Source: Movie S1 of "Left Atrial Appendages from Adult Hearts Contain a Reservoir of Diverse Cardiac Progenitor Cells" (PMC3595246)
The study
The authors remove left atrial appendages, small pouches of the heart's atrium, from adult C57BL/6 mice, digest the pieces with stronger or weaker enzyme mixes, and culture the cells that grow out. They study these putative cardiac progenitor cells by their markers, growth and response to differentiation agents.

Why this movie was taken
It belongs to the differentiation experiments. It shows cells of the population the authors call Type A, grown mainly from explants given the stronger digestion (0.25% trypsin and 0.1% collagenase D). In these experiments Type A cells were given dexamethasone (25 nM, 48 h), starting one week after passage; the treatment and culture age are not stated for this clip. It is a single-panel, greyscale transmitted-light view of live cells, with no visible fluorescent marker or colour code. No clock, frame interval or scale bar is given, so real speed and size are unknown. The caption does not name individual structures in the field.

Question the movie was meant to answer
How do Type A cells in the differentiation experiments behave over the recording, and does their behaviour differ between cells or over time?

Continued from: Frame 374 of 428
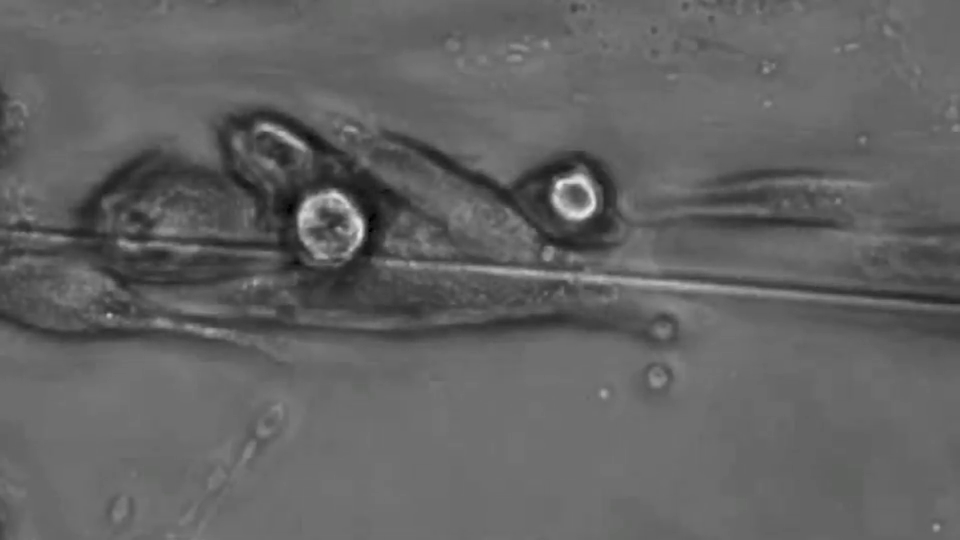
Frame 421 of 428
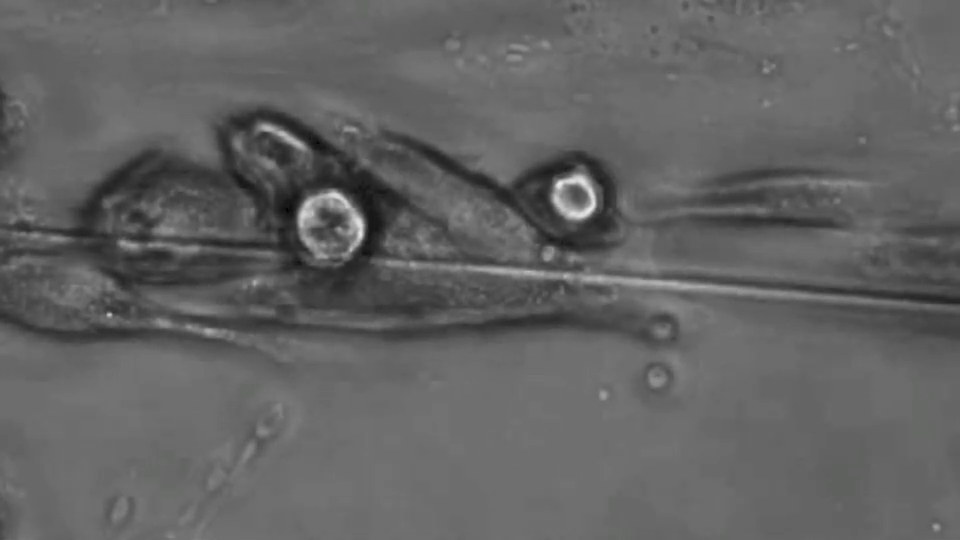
The domed cell's outer end creeps faster than before, reaching about 1.6% of the cell's length from where it began. Its inner border and the left-hand rounded cell now shift slightly in the same direction. The domed cell is probably beginning to push or pull on that neighbour, but the contact itself cannot be resolved.

The long cell beneath the strand swings its free edge outward four more times, still about every ten frames. The thin spread cell beyond the right-hand rounded cell keeps the few granules in its cytoplasm in nearly the same places. In other cultured cells, organelles usually shift visibly within minutes, so the clip probably covers only seconds. A small loose particle over bare substrate also wanders less than its own width, as free diffusion would probably allow in seconds if it is not tethered. On that timescale the sway would be fast enough to be a heartbeat-like rhythm, and the creep would be quick for ordinary crawling, so retraction fits it better.

Migration and division would be too slow to appear, and their absence says little. The left-hand rounded cell's mottling hardly changes, without furrowing or blebbing.

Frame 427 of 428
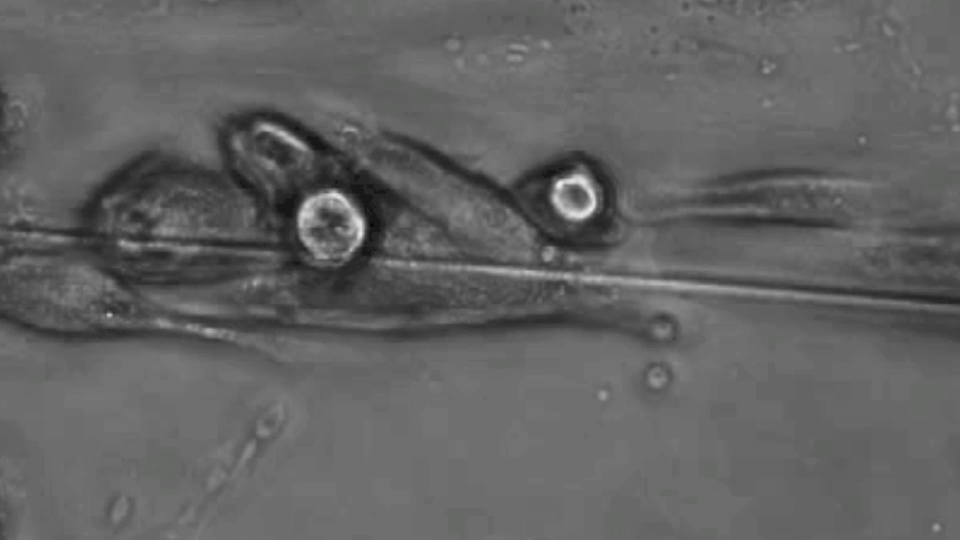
The long cell beneath the strand makes one last swing of its free edge, outward near frame 423, and the domed cell ends the recording still drawn toward the left-hand rounded cell, with no return. The elongated cell keeps its contact with the right-hand rounded cell. The left-hand rounded cell's mottling flickers by only a few per cent, which compression can produce, and its outline shows no twitch.

Over the whole clip the domed cell shortens slightly along the strand, its outer end moving about 1.6% of the cell's length and its inner border about a third as far. This one-way movement is probably actomyosin retraction; a sustained contraction is possible but would need to relax to be recognised. The long cell's free edge sways at a steady ten-frame rhythm throughout. It is the best candidate for the mild contractions named on the opening card, but its timing and strength follow the rocking of the whole field, so passive flutter is at least as likely. I find no migration of a whole cell, no division and no strong beat. Differentiation would need sarcomere or calcium markers to judge.

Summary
These cells come from adult mouse atrial appendage and may be cardiac progenitors. Spread cells keep their shape by balancing actomyosin tension against adhesions. A cell maturing into a cardiomyocyte would add sarcomeres and calcium cycling, allowing rhythmic shortening. The opening card says the movie shows mild spontaneous contractions of a differentiated Type A cell, without pointing to one.

From frame 52 to 427, two cells move in different ways. The long cell beneath the strand bows the middle of its free edge out and back about every ten frames, 37 times, with its ends fixed; the largest swings, around frames 140–190, span about 1.5% of a rounded cell's width. The whole field, including debris and the strand, rocks faintly in the same rhythm. The domed cell draws its outer end and cytoplasm steadily along the strand toward the left-hand rounded cell, by about 1.6% of its length, while its inner border moves about a third as far. It never returns. The left-hand rounded cell eases very slightly away from the strand after about frame 230.

The elongated cell and the right-hand rounded cell keep their shapes and contacts. I saw no whole-cell migration, division, blebbing or strong beat. Abrupt texture changes at frames 91, 181, 271 and 361 affect cells and bare substrate together and are video refreshes.

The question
Behaviour does differ between cells. Most stay mechanically quiet, the domed cell shortens slowly and one way, and the long cell's free edge sways rhythmically. Over time, the sway keeps its pace but varies in strength, and the domed cell's creep is nearly constant, slightly faster in the last third.

Whether any Type A cell beats is not settled. The long cell's sway is the best candidate for the authors' mild contractions, because it is rhythmic, confined to the middle of one edge and about three to four times larger than the field's rocking. Against this, it is locked to that rocking, grows and fades largely with it and follows it slightly, as a loosely attached edge shaken from outside would. A weak beat in step with the vibration cannot be excluded. No other cell shows a separate rhythm clearly above this shared rocking. The frame interval is unknown, so no beating rate can be given. Motion does not show whether a cell has differentiated, and the unstated treatment prevents attributing anything to dexamethasone.

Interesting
1. The long cell's free edge sways every ten frames, strongest midway between its fixed ends. This could be a mild beat or passive flutter. The movement is clear, its cause is not. Recording the same field on a vibration-isolated stage, with calcium imaging and then blebbistatin, would separate these: a beat should follow calcium and stop with the drug, and flutter should stop with the vibration.

2. The domed cell shortens along the strand while its neighbours hold. Its cytoplasm travels with its margin and the creep is absent from debris, so confidence in the movement is high. Retraction of a weakening attachment is the likeliest cause, and sustained contraction is an alternative. Longer timed imaging with an adhesion marker and a myosin inhibitor would test this.

3. Several cells and their tapered processes lie roughly along the straight strand. It could guide adhesion and actin alignment, which in other cultures can favour ordered sarcomeres. The alignment is fairly clear; guidance is a guess, and the strand may be a scratch. Patterned grooves, with actin and α-actinin staining, would test it.

4. Two rounded cells stay refractile beside spread neighbours. They may be weakly attached, in mitotic arrest, dying or a less adhesive subtype. Their persistence is clear, but its cause is unknown. Longer timed imaging, a viability dye, DNA staining and a gentle wash would distinguish these.

